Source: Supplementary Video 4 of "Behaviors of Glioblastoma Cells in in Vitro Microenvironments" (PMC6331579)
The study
The authors culture four human glioblastoma cell lines (LN229, SNB19, U87, U251) in hollow micro-chambers moulded in collagen I gel (6 mg/mL), closed by a collagen top layer, and compare their shape, proliferation, migration and invasion into the surrounding gel.

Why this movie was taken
It is one of a set of four, one per cell line, filming cells in one collagen micro-chamber on Day 1 after seeding (Day 0). This one shows U251 cells, with no drug treatment described. The cells express GFP (green); the collagen is not labelled. Single panel. The chambers measure 200 × 200 µm, but no scale bar is seen and it is unsure how much of a chamber is in view. The methods describe inverted fluorescence time-lapse at 37 °C and 5% CO2, one image every 15 min for 12.25 h; this file has 70 frames, more than that schedule gives, and no printed clock, so its exact timing is unsure.

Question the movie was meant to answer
What shapes do U251 cells take in a collagen micro-chamber, and how, if at all, do their shape and position change over time?

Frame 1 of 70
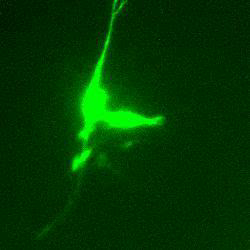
These are U251 glioblastoma cells, one day after seeding into a hollow chamber walled by collagen I. Their GFP appears to fill cell bodies and processes alike, so it reports cell shape; the collagen is unlabelled, leaving the walls unseen. In other work, U251 cells on collagen-coated gels push out actin-driven protrusions, need dynamic microtubules to keep the long ones, and pull on their attachments with myosin (PMC6345402). The movie tests which shapes U251 adopts here and whether the cells hold them or relocate.

The cells have already spread and polarised. One swollen body tapers into a long, straight process that forks near its far end, a form that suggests it is anchored and under tension, probably on collagen. A second, spindle-shaped body meets it at nearly a right angle and ends in a short, blunt protrusion; this is probably a neighbouring cell, though saturated GFP hides any boundary and a thick branch of the same cell is possible. On the side opposite the long process, a beaded extension leads to a bright elongated piece and then a faint, curved process, perhaps a thinner or out-of-focus part of the same cell or another cell. Two dim, blurred patches beside the spindle-shaped body are probably other cell parts at a different depth, so the cell count is uncertain. A single frame cannot tell which protrusions are advancing.

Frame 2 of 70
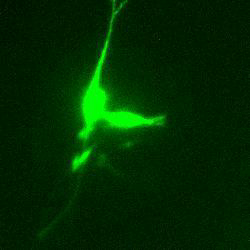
The spindle-shaped cell is remodelling its leading tip while its body stays put. The blunt end seen earlier has opened into a small fork, with two thin prongs and a dimmer gap or thin sheet between them, and it reaches about as far as before. This is probably actin-driven: the tip spreads a thin lamella or filopodia and samples for places to grip, and a thinner tip holds less GFP and looks dimmer. A slight focus change could sharpen a fork that was already there, so one interval does not show net advance.

The rest holds its shape. The swollen body and its long, straight process keep their position, and the far branches still diverge from the same point, which fits stable anchorage at this timescale. The narrow link to the elongated bright piece looks fainter, but overall GFP signal and background haze also dropped, so I would not call it thinning or separation. Protrusion tips thus seem to change faster than cell bodies move.

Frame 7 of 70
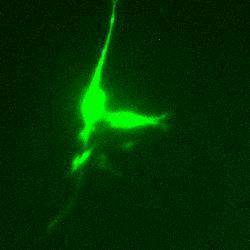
The U251 cells are pruning some protrusions while extending others, and the bodies stay anchored. On the long process, the side branch shortens step by step until it is absorbed, leaving one main shaft with a small swelling near the old branch point. That is probably cytoplasm drawn back as the branch lost its grip and its actin and microtubules disassembled. In many migrating cells, competing branches are resolved this way, but the shaft's end is out of view, so I cannot say whether it advances.

The faint, curved process on the opposite side also draws back gradually at its tip, although its dimness makes focus a partial alternative. Meanwhile the spindle-shaped cell widens its fork and its thin prongs reach slightly farther, which supports real tip remodelling over the focus change I allowed for earlier. The neck joining it to the swollen body has dimmed and narrowed, favouring two touching cells without proving it.

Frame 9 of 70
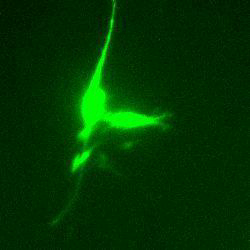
The U251 cells keep their bodies in place while their thin processes go on adjusting, so tip turnover still runs ahead of any net movement. The faint, curved process shortens a little more, and its tip draws back toward the bodies as the shaft becomes thinner and better defined. Its sharper outline now argues against focus loss as the whole cause of the shortening; probably the tip is losing grip and actomyosin is pulling in the slack. The spindle-shaped cell's prongs creep outward slightly with little change in its body, which fits continued probing without enough traction to pull the cell along.

The neck between the spindle-shaped and swollen bodies looks slightly fuller, but the whole image brightens over the same interval and the neck gains no more than that. It therefore shows no sign of cytoplasm shifting or of the cells pressing closer, and leaves open whether this is one branched cell or two touching ones. The long process remains straight, with its remnant swelling now less distinct, consistent with the lost branch's contents being absorbed into the shaft.

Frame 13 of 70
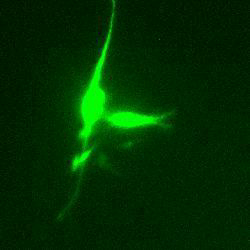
The U251 cells go on trading protrusion at one end for withdrawal at another, with both bodies still in place. The faint, curved process draws its tip in further, in small steps, and keeps its curve; this steady pace looks more like gradual loss of grip and reabsorption than a sudden release of a taut process. The spindle-shaped cell's prongs reach slightly farther, and the lower one changes from a blunt, hooked end to a thin, straight extension, probably as actin bundles replace a small ruffle.

The neck between the two bodies dims progressively until only a faint bridge remains. Overall signal also falls, but the thread from the swollen body to the elongated bright piece becomes clearer over the same period, so dimming alone is a poor explanation. This again favours two touching cells, although a thin cytoplasmic link or a focus shift remains possible. The clearer thread suggests that the elongated piece and curved process belong to the swollen cell, perhaps as its trailing side.

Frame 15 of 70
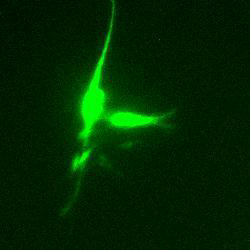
The U251 cells stay anchored and keep trimming the faint, curved process. Its tip holds, then draws in slightly while becoming broader and blunter. This fits a weakly attached end pulling back and gathering membrane and cytoplasm as it shortens, although such a small step says little about speed. The long process on the other side keeps its straight course, so the swollen cell probably still has firm grip there.

The spindle-shaped cell makes no clear forward gain: its upper prong keeps its reach, and its lower one blurs and blunts in one frame before it is again a thin, straight extension. The lower prong is therefore being kept up instead of withdrawn, with only a brief fluctuation of its tip. The cell's end facing the swollen body looks slightly rounder, and the bridge between them stays faint, which mildly favours two cells. The thread to the elongated piece is no sharper than before, so its earlier clarity may have been partly focus and is weak evidence that the piece belongs to the swollen cell.

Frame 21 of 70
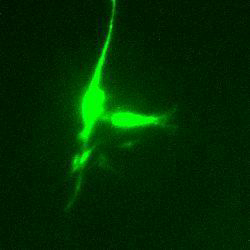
The swollen cell's probable trailing side pulls in further and then pauses, while both bodies stay anchored. The faint, curved process shortens over the first half of the interval and becomes straighter, then its tip nearly holds its place and tapers to a thin point. Its shaft meanwhile brightens nearest the elongated piece, so GFP-filled cytoplasm is probably draining from the tip toward its base. The straightening suggests the process is now pulled taut against a remaining attachment, with the thin point perhaps a membrane strand still held there. This makes the withdrawal stepwise, not as steady as I described earlier.

The spindle-shaped cell keeps its forked tip at about the same reach, but the prongs become fainter and more diffuse, so it is reshaping the tip without clear traction. The bridge to the swollen body becomes visible again, showing that its fading was not lasting separation; whether it is a contact or a shared process remains open.

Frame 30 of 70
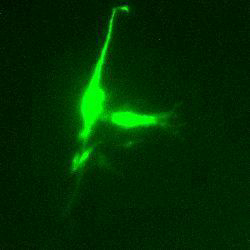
The swollen cell redirects its long process, replacing the old distal shaft with a side branch. A small swelling forms near the far end and enlarges as the shaft beyond it disappears. A short branch then grows sideways from that spot, reaching farther and ending in a thicker tip. This looks like a switch of growth axis: actin assembly probably builds the new branch while cytoplasm from the abandoned segment drains into it, although a retracting end folding sideways could contribute. The remaining shaft stays straight and the body does not recoil, so the cell probably keeps its grip near the bend. My earlier picture of a stable anchored process holds for the shaft but not for its distal end.

The faint, curved process dims and its tip reaches slightly farther out again, so its withdrawal has stopped or partly reversed; thinning or defocus could explain the dimming. The spindle-shaped cell's faint prongs splay a little farther, still without moving its body.

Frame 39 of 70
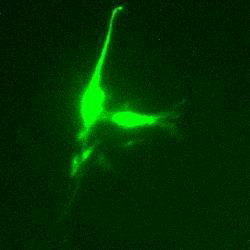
The swollen cell does not consolidate its new side branch. The branch first thickens and forks, then sends a thin spike back toward the old shaft's direction, reaching the edge of view, before it shrinks over the rest of the interval to a short, thin hook. My earlier "switch of growth axis" now looks like a brief probe. The actin-driven tip probably found too little grip, so its cytoplasm drained back into the shaft. The sharp bend also softens into a curve, suggesting weaker local anchorage there, yet the shaft stays straight and the body does not recoil, so some grip must remain.

The spindle-shaped cell extends its splayed prongs slightly farther, and its blunt front tapers toward them, perhaps as cytoplasm feeds into the thin protrusions. It also raises a small pointed spur from its flank, at a right angle to its axis, so this cell too is probing in more than one direction; its rear end stays put, so it has not travelled. On the swollen cell's opposite side, the bright piece becomes more divided and its far part stretches outward, while the faint process shows no clear net change.

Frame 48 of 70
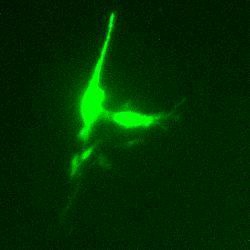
The swollen cell finishes withdrawing its failed side branch and then begins to shorten the long process itself. The thin hook shrinks slowly over the first two-thirds of the interval, then disappears fairly abruptly, and the shaft's end draws back toward the body as a straight, slightly thickened tip. This looks like the release of a last weak attachment at the bend, with actomyosin pulling in slack and cytoplasm gathering at the tip. The grip I inferred near the bend was therefore temporary; the shaft stays straight without it, so microtubules or attachments farther back probably support it. The body still does not recoil.

The spindle-shaped cell drops one side of its fork: its lower prong shortens while the upper one keeps its reach, and the tapered front becomes blunter, probably as cytoplasm returns from the lost prong. The bridge between the bodies fills in somewhat, without showing whether it is contact or continuity. The faint process shows no clear change.

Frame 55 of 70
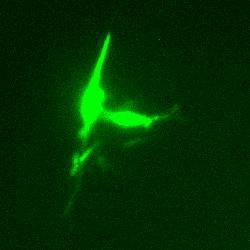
The swollen cell is now steadily withdrawing its long process, a gradual pull-back and not a snap. The tip retreats by similar steps throughout, and the shaft stays straight while its base thickens toward the body. Probably actin and microtubules are disassembling from the end as actomyosin pulls, and the freed cytoplasm drains back into the cell. Midway, a short spur sprouts beside the tip and is soon absorbed, so the retreating end can still protrude but does not gain a hold. Behind the tip, a very dim strand and a spot stay near the old bend, probably a retraction fibre still stuck there. The body stays in place, so losing this process has not yet led to travel.

The spindle-shaped cell keeps only one clear prong and takes in most of its small flank spur. The prong's base brightens and narrows, while its far end draws back slightly and bends, suggesting cytoplasm is entering a process under little tension. At the rear, this cell tapers toward its neighbour and the bridge fills in, which weakens the case for separate cells but could still be overlap. The faint process opposite shortens slightly and looks sharper; focus may contribute to the sharpening.

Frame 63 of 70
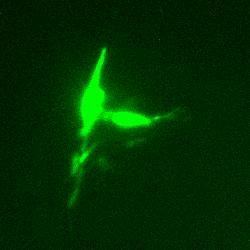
The swollen cell is now shortening from both ends, so it is losing its elongated shape without travelling. Its long process keeps drawing back in small steps, losing roughly another fifth to a quarter of its length while staying straight and tapered, which fits continued disassembly from the tip with enough internal support to prevent buckling. On the opposite side, the faint process pulls in early, then holds, and its end becomes thicker and brighter, probably as cytoplasm gathers in a shortening tip. The thread joining the body to the elongated piece also reappears, modestly supporting one continuous cell, though focus may contribute to both brightenings.

The spindle-shaped cell absorbs the stub of its lost prong, leaving one process that straightens and reaches about as far as before, as if it regained some tension. At the rear, its body rounds slightly, but the bridge to the swollen body stays as filled as it became last time. The link is thus more lasting than a passing overlap, although GFP alone does not settle whether it joins two cells or parts of one.

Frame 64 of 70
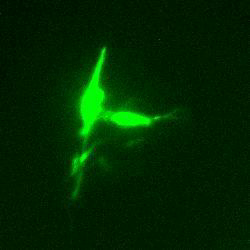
The swollen cell's probable trailing process lets go again, pulling in noticeably within a single interval after its recent hold. Its tip draws toward the bodies by roughly a quarter of the faint shaft's length and stays as a small, blunt end. Overall signal drops too, but the previously bright end has moved, so dimming alone cannot explain the shortening. Probably the tip lost a local adhesion and actomyosin took up the slack. The bright elongated piece nearer the body keeps its place, so the release seems confined to the far segment, with grip remaining closer in.

The long process on the other side nearly holds its length, so the two ends are not retracting in step. The spindle-shaped cell's single process keeps its course, but the outer part of its thin line gives way to a broader, dimmer end. That end holds its signal while the rest of the image dims, so it is probably spreading into a thin sheet and not withdrawing. Both bodies stay put.

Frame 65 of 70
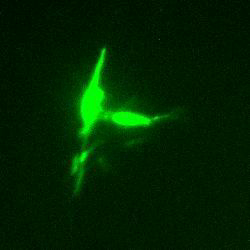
The swollen cell's probable trailing process keeps pulling in, but by a much smaller step than last time, so the release is slowing instead of running to completion. Its tip draws slightly closer to the bodies and loses its blunt, brighter end, leaving a straighter, tapered shaft. Probably most of the slack was taken up in the previous step, and the cytoplasm gathered at the tip is now spreading back along the shaft, though slight defocus could also dim the end.

The bright elongated piece keeps its place but looks more compact, as its end pointing toward the spindle-shaped cell fades. That could be a small local withdrawal, but one interval cannot separate it from a focus change. The long process holds its length, so the two ends still shorten independently. Both bodies stay put, and the spindle-shaped cell's single process and the faint bridge show no clear change.

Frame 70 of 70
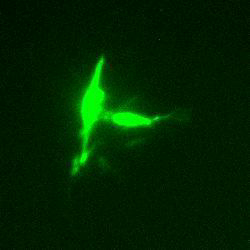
The swollen cell finishes absorbing its probable trailing process. The faint shaft shortens in successive steps until its tip merges into the elongated piece, so the slowing I read last time was only a brief pause. A barely visible strand remains along a line beyond it, perhaps a retraction fibre. Meanwhile the thread from the body to that piece thickens and brightens into a continuous taper, while the piece itself stays put. This is the strongest support so far that the piece belongs to the swollen cell. Probably freed cytoplasm drains back through the thread while adhesions at the piece still hold. The long process holds briefly, then resumes its slow retreat, so the cell is again shortening from both ends.

The spindle-shaped cell does the opposite: the end of its thin process spreads into a dim fan, probably a thin lamella pushed out by branched actin. Its signal rises steadily as overall brightness stays low, so this is new spreading and not blur alone, but the body does not follow. The bridge remains unresolved. Within this movie, then, these U251 cells keep elongated bodies and repeatedly remodel their protrusions, without clear body migration or visible invasion.

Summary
These U251 cells explore their surroundings with thin protrusions while their bodies stay anchored. GFP fills the cells and reports shape; in other work, U251 cells use actin-driven protrusions, microtubules that sustain long processes and myosin-based traction (PMC6345402), but none of these is labelled here. At frame 1, a swollen cell has a long, straight, forked process and, opposite, a faint, curved one; a spindle-shaped body, probably a neighbour, meets it at nearly a right angle. By frame 13 the long process has lost a branch, the faint one has shortened and the spindle-shaped cell has forked its tip. Around frame 30 the long process swaps its distal shaft for a side branch, which forks, fails and is withdrawn by about frame 48, while the spindle-shaped cell raises a flank spur that it mostly takes back by frame 60. The shaft then retracts through frame 70, and the faint process is absorbed in steps. The spindle-shaped cell drops to one thin process, whose end spreads into a dim fan over about frames 63–70. Frame numbers stand in for times because the interval is uncertain.

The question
The movie partly answers it. These U251 cells take elongated, polarised shapes, one a swollen body with opposed processes and the other a spindle (frame 1). Shape changes mainly through protrusions: branch loss and tip forking (frames 1–13), a transient side branch (frames 30–48), then shortening of the long process and complete loss of the faint one (frames 48–70), as the spindle-shaped cell builds a new fan at its tip. The swollen cell's visible end-to-end length falls to about half. Position hardly changes: between frames 1 and 70 each body's centre shifts by about a tenth of the swollen body's width or less. One or two cells cannot represent the line, dim patches at other depths leave the count uncertain, and the unseen walls mean that invasion or wall contact cannot be judged.

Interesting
First, the swollen body does not recoil as it loses long processes on opposite sides (frames 48–70). Its main grip may lie beneath the body, or the processes may carry little load. A dim strand and spot left near the old bend (frames 52–63) suggest the tip left a retraction fibre still attached. I am confident of the immobility, less so of the cause. Laser-cutting a process and imaging paxillin with labelled collagen would test this.

Second, the thread to the elongated piece brightens as the faint process shortens (about frames 52–62) and thickens as it disappears (frames 65–70), suggesting cytoplasm returns through it. Confidence is moderate, since focus could contribute. Confocal volume measurements and photoactivated GFP would track the flow.

Third, the bridge between the bodies dims to about frame 39, refills by frame 55 and then never visibly breaks. It could be overlap, a contact or a cytoplasmic link; in other work, glioblastoma cells form networks through tumour microtubes built of actin and microtubules (PMC9103681). Confidence in a true link is low. Membrane and nuclear labels would count the cells, and photobleaching one body would test exchange.

